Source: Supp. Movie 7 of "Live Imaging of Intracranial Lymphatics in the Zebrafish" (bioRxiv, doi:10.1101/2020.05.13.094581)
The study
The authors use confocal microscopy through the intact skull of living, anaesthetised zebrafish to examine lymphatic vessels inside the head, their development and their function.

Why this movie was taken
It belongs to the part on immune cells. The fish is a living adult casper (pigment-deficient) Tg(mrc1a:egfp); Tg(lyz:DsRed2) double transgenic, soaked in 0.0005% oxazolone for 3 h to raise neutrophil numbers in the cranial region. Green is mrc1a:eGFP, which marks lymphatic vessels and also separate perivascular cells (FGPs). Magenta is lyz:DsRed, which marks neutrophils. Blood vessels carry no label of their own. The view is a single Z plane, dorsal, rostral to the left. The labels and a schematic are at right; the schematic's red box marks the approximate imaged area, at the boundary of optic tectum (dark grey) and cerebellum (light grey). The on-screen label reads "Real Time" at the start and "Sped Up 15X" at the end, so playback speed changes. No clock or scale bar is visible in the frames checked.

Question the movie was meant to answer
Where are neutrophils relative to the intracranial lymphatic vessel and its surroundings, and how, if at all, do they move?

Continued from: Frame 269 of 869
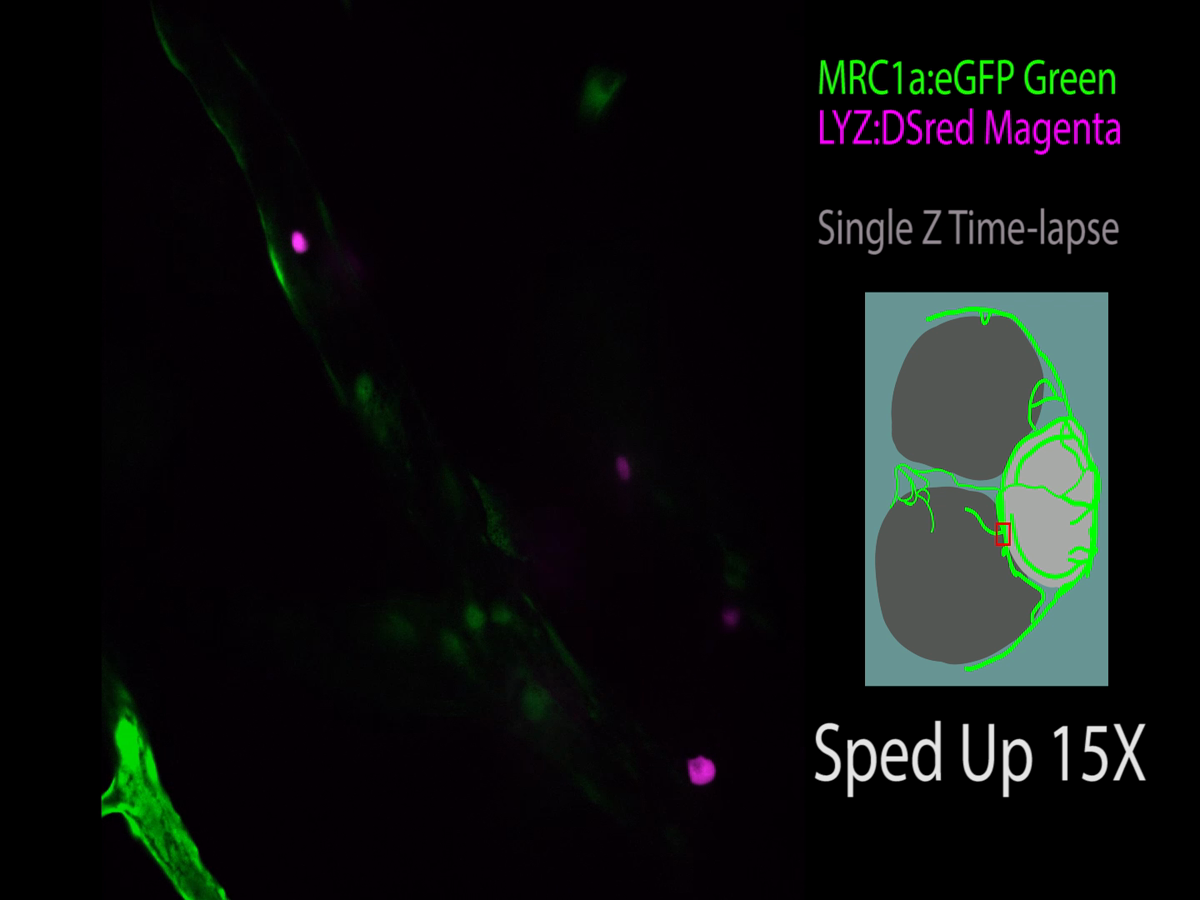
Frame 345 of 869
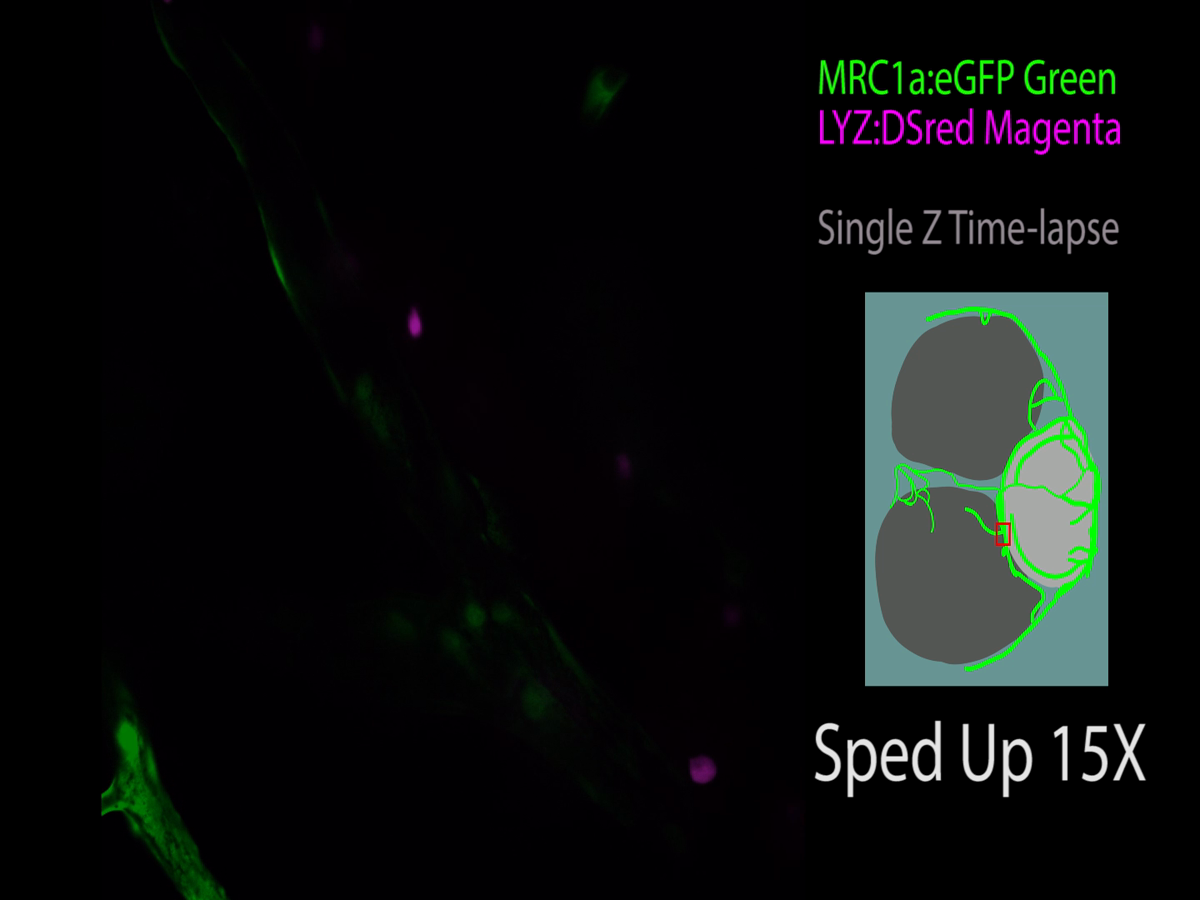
The lymphatic carries its mobile neutrophil through to the rostral limit of the view, where only a sliver of the cell remains. The neutrophil advances two to three of its own diameters at each equally spaced step, without reversing or pausing, and stays compact between the walls. Such persistent one-way travel, repeating the first mover's course, again favours lymph flow over crawling. The stationary neutrophil stays faintly in place behind it.

Outside the wall, a single round neutrophil enters rostrally late in the interval and runs caudally along the whole path past the lymphatic, and a second follows the same course. Each keeps one direction and moves about nine to ten times faster than the lymphatic cell. That is strong support for a stream in an unlabelled blood vessel running opposite to lymph. These cells are slower than those followed just before and no longer smeared into streaks, so the stream itself has probably slowed. The resident neutrophil and the two farther ones only dim or sharpen in place as focus shifts.

That shift also slices the mrc1a-positive structure beyond the side branch, revealing two walls around a dark lumen. It is therefore a hollow vessel, supporting a second lymphatic segment, with no neutrophil visible in it here.

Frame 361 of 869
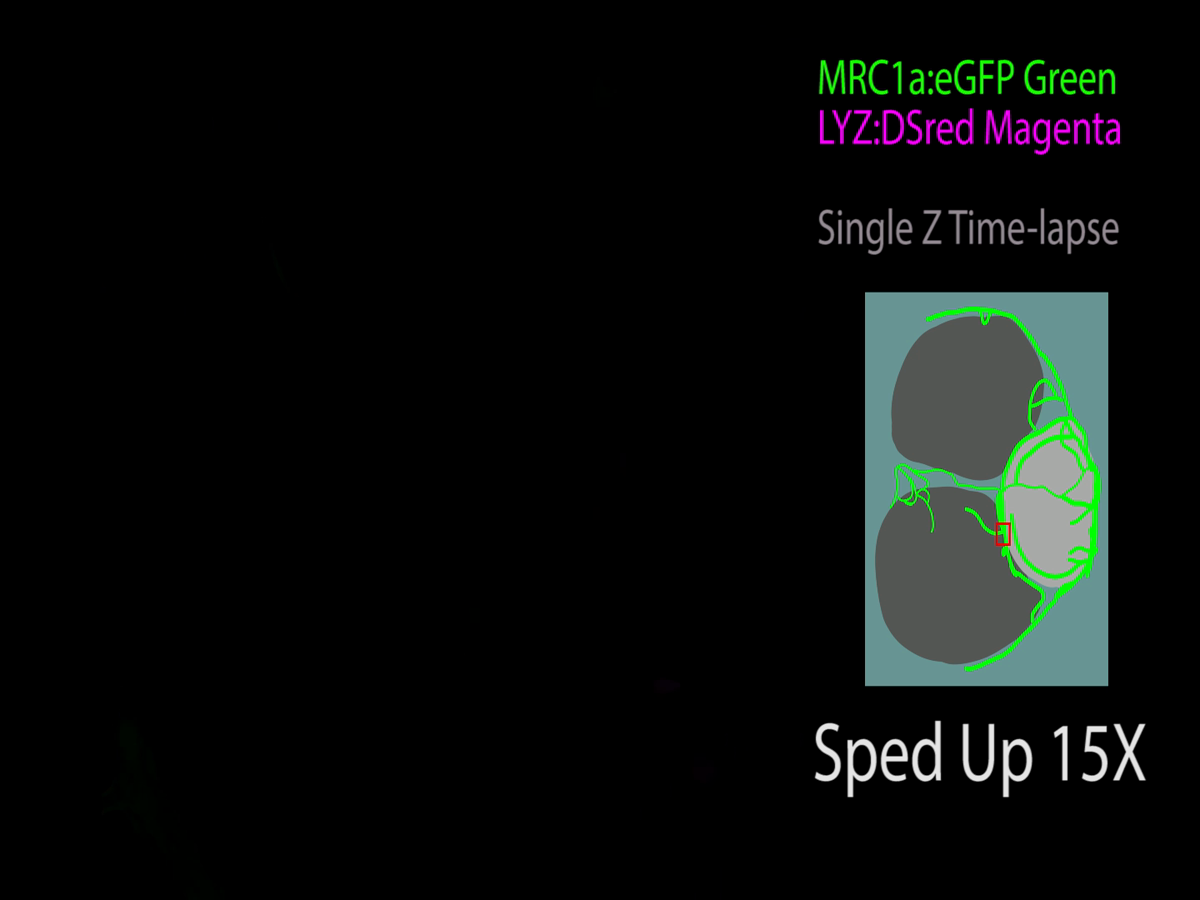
Two neutrophils outside the lymphatic travel caudally together, opposite to the rostral movement seen within it. The bright leading cell runs along the same path parallel to the lymphatic wall, while a dimmer one trails it by a nearly constant distance in each successive view. Matching steps of several cell diameters fit two cells carried by one stream, most likely blood in an unlabelled vessel.

The leader's last steps are shorter as it nears the resident neutrophil beside the caudal wall, much as an earlier cell slowed there. Flow may slow at this place, or the cell may briefly interact with endothelium; the resident cell does not move. The pair is clearly slower than the streaks early in the recording.

All the fluorescence then fades together, an editing fade rather than loss of cells or reporter expression.

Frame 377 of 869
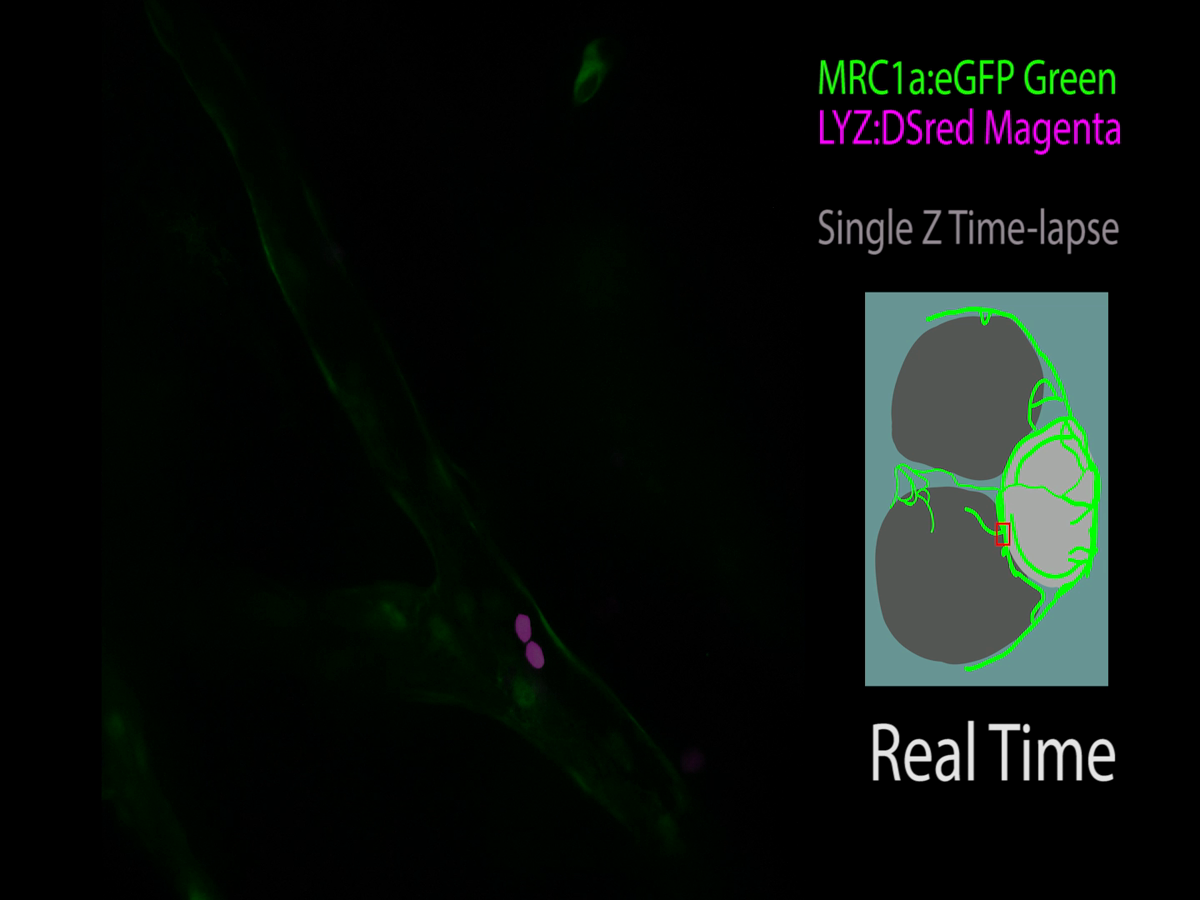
Two lyz:DsRed neutrophils now sit end to end within the lymphatic outline at the branch junction, in what appears to be a separate real-time clip. The previous clip has faded to black, so the pair's appearance is not an arrival, and the time elapsed between the clips is unknown. The same forked mrc1a-positive vessel, the probable FGP and a faint neutrophil beside the caudal wall mark the same site; that neutrophil is probably the resident cell.

The pair could be two cells carried together by lymph, or two held near each other on the endothelium. Rounded endothelial patches beside them show that the plane grazes the wall here, so a position in the lumen is likely but unproven. Their flat, even fill may be saturation or added highlighting, so their oval shape says little about crawling. One view of this clip shows no movement, and the image may still be fading in, so absence of other neutrophils is not meaningful.

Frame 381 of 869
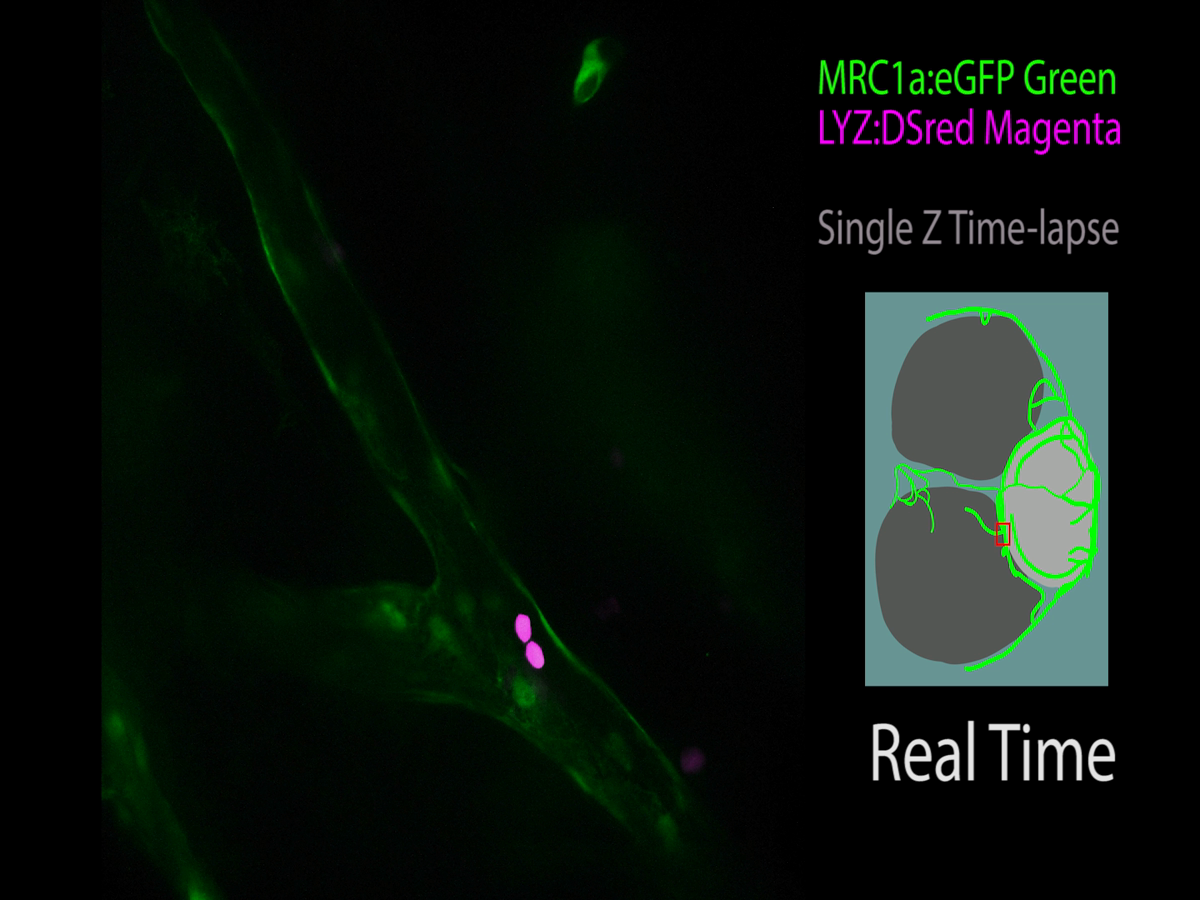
The neutrophil pair at the lymphatic junction has not visibly moved, but this says little about adhesion. The interval is very brief and covers the clip's fade-in, during which a single scan may simply be held on screen. Both cells keep the same position, spacing and outline, so neither carriage by lymph nor crawling can be judged yet. Their edges stay sharp and their fill uniform while other neutrophils look soft and grainy, which again suggests saturation or added highlighting.

As the image brightens, the stationary neutrophils become visible again. The resident cell lies beside the caudal wall, two fainter cells lie farther outside the lymphatic, and a very dim one lies at the rostral wall, probably the cell held there before. A faint haze beside the rounded endothelial patch may be the junction cell. These positions suggest that the parked population is largely the same as in the first clip. No streak is caught in the neighbouring path, but one brief view cannot show that blood transit has stopped.

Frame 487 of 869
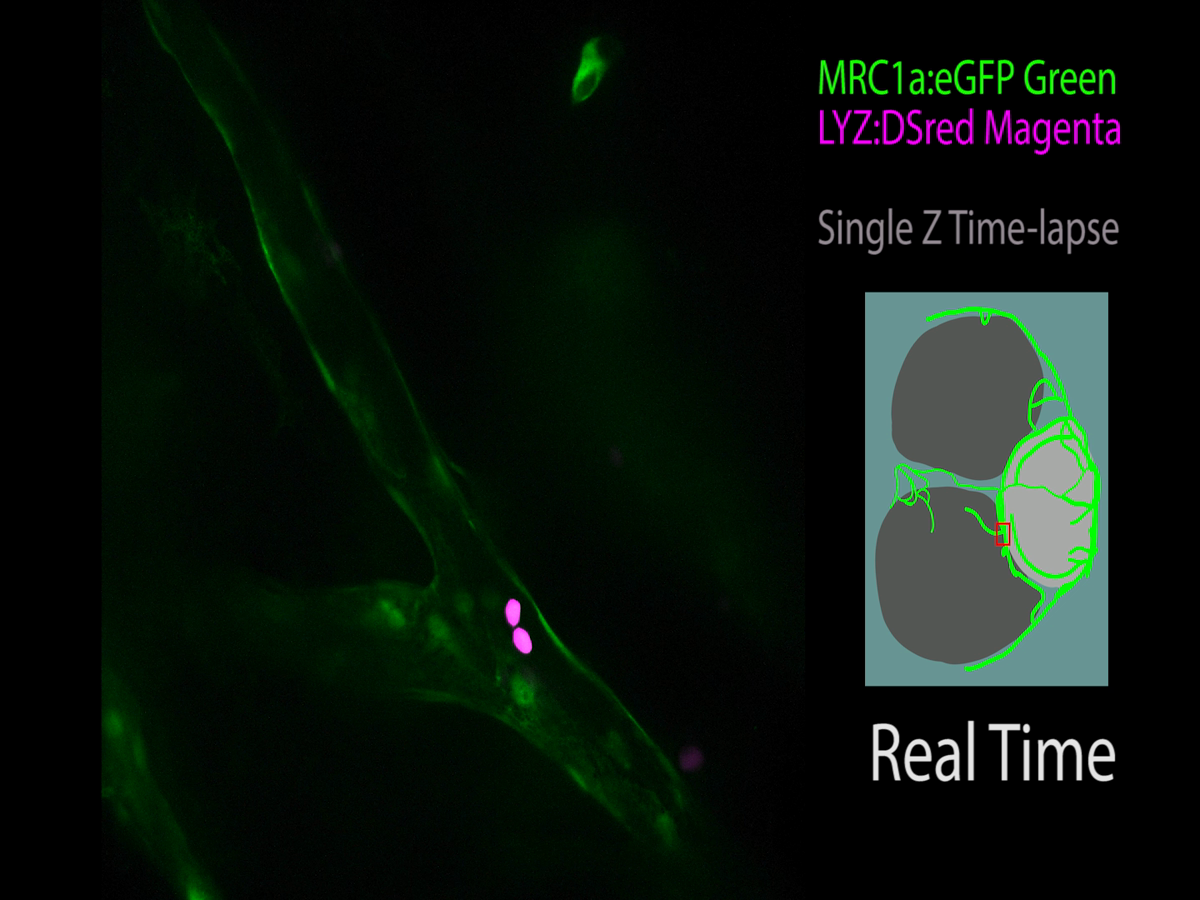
The neutrophil pair in the lymphatic is moving, creeping rostrally in small, even steps in what is labelled real time. Both cells keep their spacing and advance little more than half a cell length in total, while the lymphatic walls, the endothelial patch beside them and the probable FGP barely shift. That rules out firm adhesion and tissue drift. Joint movement in the same direction as the earlier cells fits slow lymph flow carrying two neutrophils that may be stuck together. If the label holds, this takes only seconds, at nearly the pace of the earlier cells and well above known crawling in lymphatics, so coordinated crawling is unlikely.

Outside the wall, one of the faint neutrophils I called parked was probably not parked: it seems to slip caudally along the wall, about a cell diameter per scan, and fades from view. It is several times faster than the pair and travels the opposite way, as expected in a neighbouring blood vessel. It is also far slower than the streaks in the first real-time clip. The resident neutrophil stays beside the caudal wall.

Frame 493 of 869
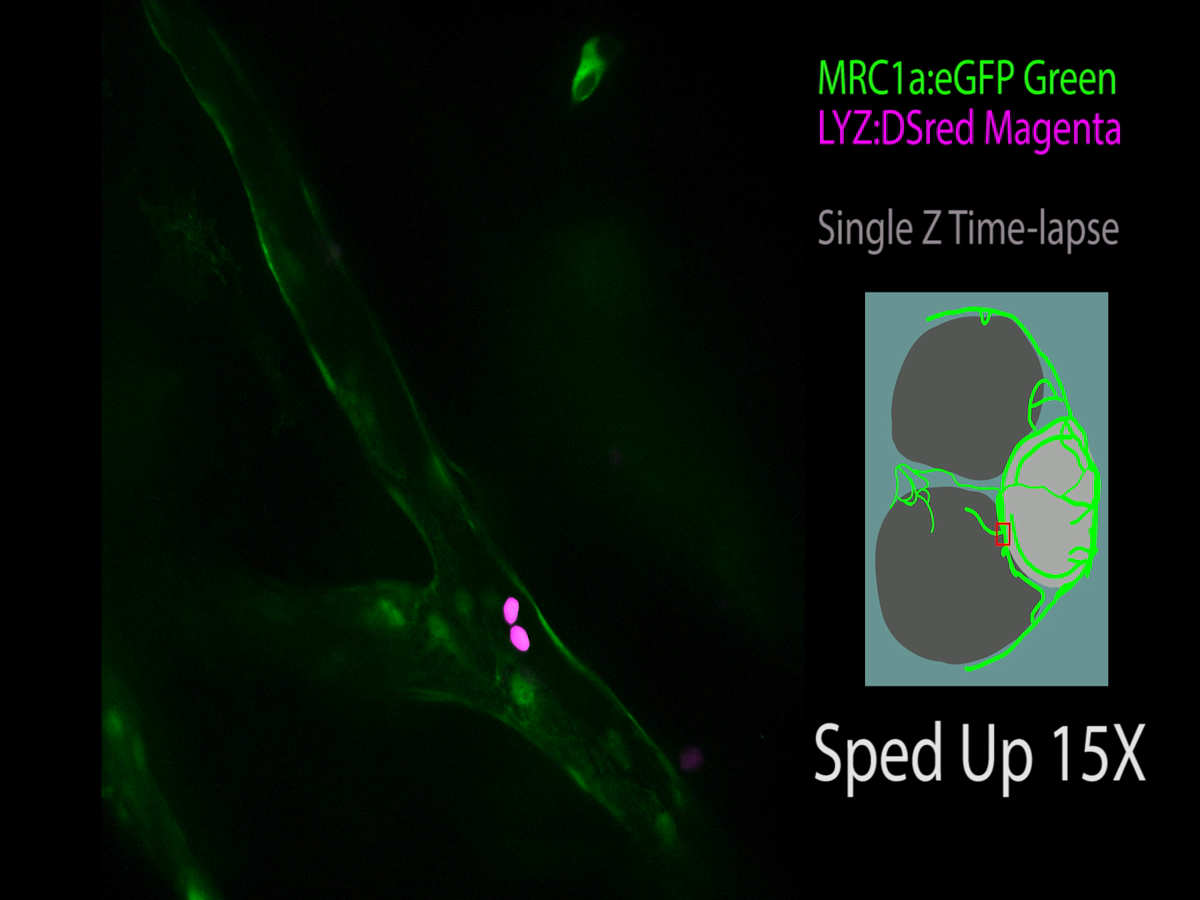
The neutrophil pair continues its slow rostral creep in the lymphatic as playback switches to 15X. Both cells shift together by only about a tenth of a cell length, with the same spacing and tilt, while the lymphatic walls, the endothelial patch and the probable FGP hold still. The shift is very small, but it follows the earlier direction and starts from where the pair had just been, so this is the same recording carried on and not a replay. It adds little to the choice between lymph flow and coordinated crawling, and because the speed change falls within the interval, it gives no rate.

The resident neutrophil beside the caudal wall, the dim cell at the rostral wall and a faint cell farther outside the lymphatic all keep their places. No bright neutrophil is caught in the neighbouring path, which over so brief an interval does not show that blood transit has stopped.

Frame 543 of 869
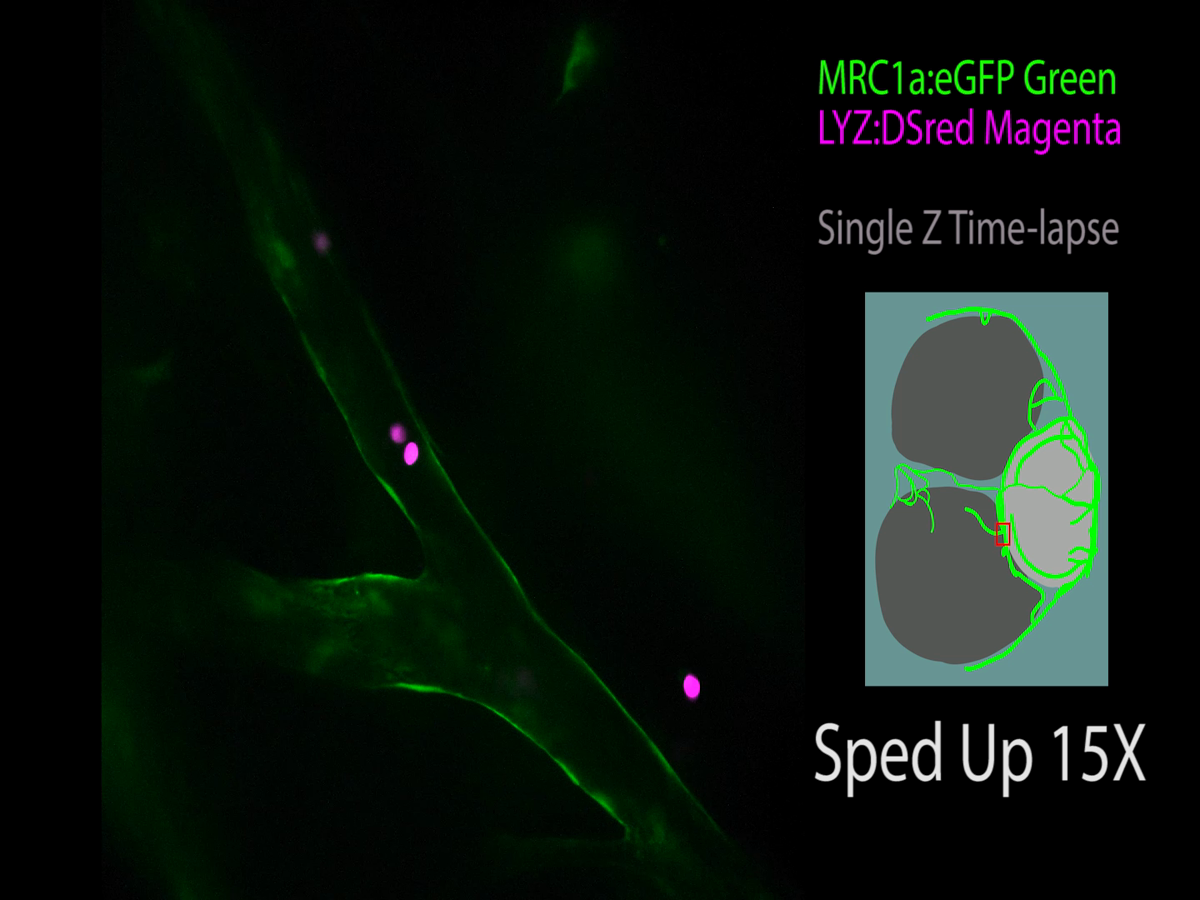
Lymph flow remains the better explanation for the paired neutrophils, which travel rostrally out of the junction and into the narrower vessel without reversing. They speed up by about a third to two-fifths between the junction and the stretch just past the fork, then ease again. That is the pattern expected where a stream narrows, although much weaker than the burst shown by the earlier single cell, so flow also varies with time. The gap between them opens and closes and the leading cell changes tilt, which argues against my suggestion that they are rigidly stuck together. A late focal shift shows the trailing cell sharp between two walls, supporting a luminal position; the same shift brightens the stationary neutrophil ahead and dims the resident cell.

Outside, two more neutrophils sweep caudally on slightly offset, parallel courses, about five times faster than the pair. This repeat makes mistaken cell identity less likely and supports blood-vessel transport. They take longer to run the path than the cells followed in the first clip, so the outer stream seems to be slowing. The brighter one slows near the resident cell, as its predecessors did, so flow probably slows there, although rolling on endothelium could contribute.

